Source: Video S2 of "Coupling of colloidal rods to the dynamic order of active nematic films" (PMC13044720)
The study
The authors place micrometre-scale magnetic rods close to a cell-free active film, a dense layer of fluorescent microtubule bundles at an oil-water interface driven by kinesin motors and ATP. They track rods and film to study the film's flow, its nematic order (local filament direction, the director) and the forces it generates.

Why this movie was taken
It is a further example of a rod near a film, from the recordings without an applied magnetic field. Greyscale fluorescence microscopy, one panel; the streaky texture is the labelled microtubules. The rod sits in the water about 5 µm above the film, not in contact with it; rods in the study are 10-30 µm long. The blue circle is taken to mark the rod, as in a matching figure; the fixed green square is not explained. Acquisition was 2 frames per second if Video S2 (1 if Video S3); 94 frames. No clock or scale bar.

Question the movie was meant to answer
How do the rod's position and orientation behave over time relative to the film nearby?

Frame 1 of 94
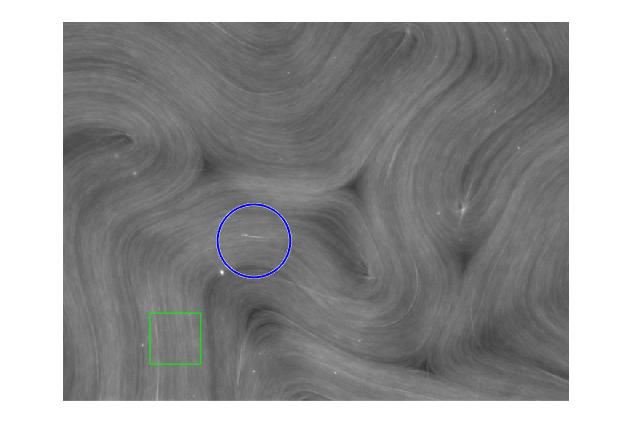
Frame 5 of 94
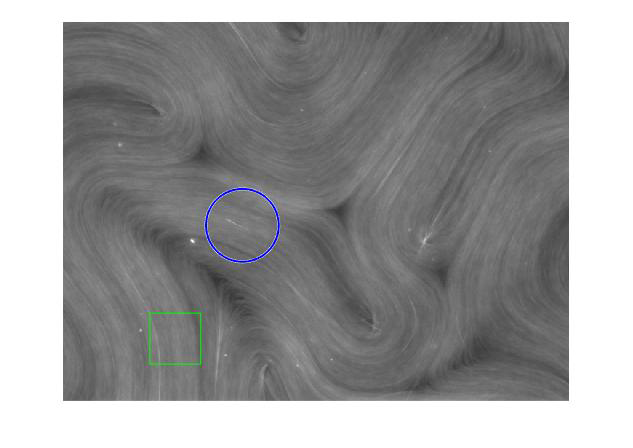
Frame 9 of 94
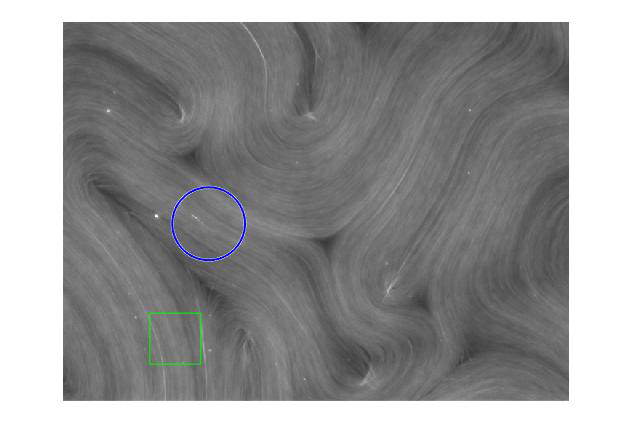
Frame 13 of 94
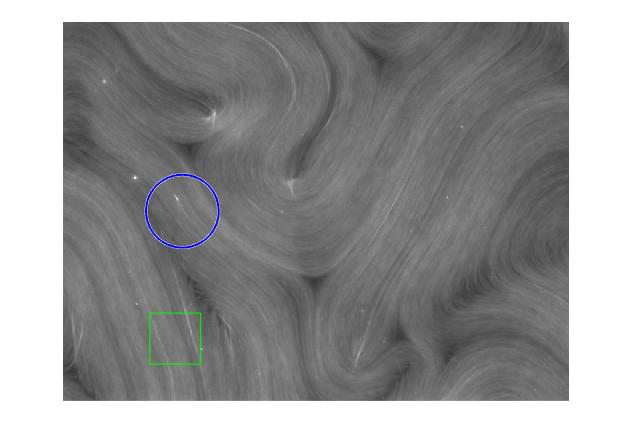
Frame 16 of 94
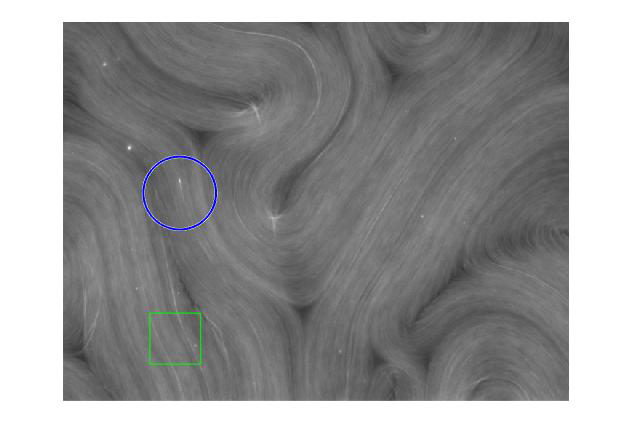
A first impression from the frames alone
Measured vorticity plus strain leaves about a quarter of the rod's turning unexplained. From the notes' measurements: vorticity plus strain follows the rod's turning well (correlation 0.83) but gives only about three quarters of the total. The shortfall has the same sign in frames 48-63, when the rod turns clockwise with little vorticity. Inference: flow tracking on streaky bundles may underestimate gradients, because motion along a featureless bundle is poorly detected, or the rod may feel an extra torque toward the director. The second possibility is the effect the study would want to find. If it is real, the residual should depend on the signed angle between rod and director.

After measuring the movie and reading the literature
Rod's "unexplained" turning comes from blurred flow measurement
One rod drifting above a flowing protein film seems to turn more than the measured flow explains, but film without a rod shows a similar shortfall, and the net gap closes with a finer measuring window, so no extra torque is needed.

Limits first. This is one rod. No bead or speck validation was possible, the residual-angle test had no positive control, and the second unforced rod (s004) still shows a shortfall, with poor registration and no control.

The rod turns about 211° while drifting with the film. The first reader found vorticity plus strain explaining about three quarters, and asked whether tracking underestimates gradients or the film exerts an extra aligning torque. The rod track is sound: bright-field movie s005 shows the same event, with angles agreeing to about 1°.

The shortfall appears with coarse methods. Block matching with 32-pixel windows gives 185° and a slope of 0.74. It is not stable: direct deformation fits give 204-211° at 36-45 pixels and 179° at 90. Finer is not always better, since a noisy 30-pixel fit gave 145°. The turn in frames 48-63 is indeed strain-driven locally; the prediction reaches 50° of 52° at 36 pixels but 43° at 45.

The main control needs no rod. At 366 film points, the film's own director turning is also under-predicted, with slopes 0.92, 0.89 and 0.77 at 36, 45 and 70 pixels. With the rod's masks applied to 248 points the slopes are 0.93, 0.89 and 0.74, against 0.83, 0.84 and 0.73 for the rod. No difference is resolved, though all differences are slightly negative. Leaving out the first nine frames and correcting for angle noise, the rod gives 0.90, 0.89 and 0.75. Forty-eight-pixel block matching did not match: film 0.54, rod 0.72.

Synthetic warps show the wide fit is accurate for uniform gradients and the narrow fit loses about 10%. That points to non-uniform flow within wide windows, which is inferred and untested.

An aligning torque should make the residual oppose the rod-director angle. The relation is weak and has the opposite sign, and I have not explained it. With angles spread by only 4°, this is supporting evidence, not proof.

The source paper already states that its PIV cannot resolve the time-dependent torque, and Fig. 8 shows large scatter for misaligned rods. It does not give the free-rod budget. By eye, Fig. 2 uses frames 57, 63, 69 and 75 of this recording at 1 frame per second, so this is Video S1 material, and Fig. 3a appears to plot this rod.

Verdict: for this rod, mainly a measurement effect. Tracking underestimation is supported; an extra torque is not, though a contribution near 10% is not excluded.

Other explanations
Extra torque toward the director (about 4%): needs a residual that falls as rod-minus-director angle rises. Slopes are positive: +0.14 [0.03, 0.21], +0.12 [0.01, 0.18] and +0.24 [0.10, 0.53] at 36, 45 and 70 px. This is the wrong sign, but it is itself a nonzero relation I have not explained (possibly the rod leading a spatially averaged director; inference). The angle SD is only 4° and one director setting (20 px sigma) gave mixed signs, so this test is weak, and its positive control on misaligned rods was not run.

Missed motion along bundles: rod moves 5% faster than the fitted film along its axis and 2% across, rms slip 1.23 against 0.45 px. May contribute to the same shortfall; about 30%.

Rod tracking error: two modalities agree to about 1°, but removing frames 1-9 lifts the 36 px slope from 0.83 to 0.88, so early-frame effects contribute a little.

Flow decay with height: would make the rod turn less than the film; opposite sign (inference).

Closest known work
PMC13044720 (opened, the source paper): same rods and film; attributes alignment to hydrodynamic shear and extension and states the PIV limit. Left as new: only the numerical size of the shortfall for one free rod and the rod-free control showing a similar one. PMC9929493 (not opened, search abstract only): flow turning defects in active nematic films, not rods. Searches on velocimetry, flow alignment, fibres in filtered gradients and optical flow returned nothing on this bias. Gradient loss by averaging and slender rods turning as material lines are general knowledge, not checked against a paper here.

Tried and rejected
Bright-field affine flow in s005: registration failed, not counted. Director with 20 px sigma: 3 frames of gross error, mixed signs. 30 px fit with finest smoothing: 145° net, r 0.41, noisy; it counts against 'finer is always better'. Not run: residual-angle positive control on misaligned rods (bright-field flow unreliable), bright-speck or bead gradients, non-uniform synthetic flows.

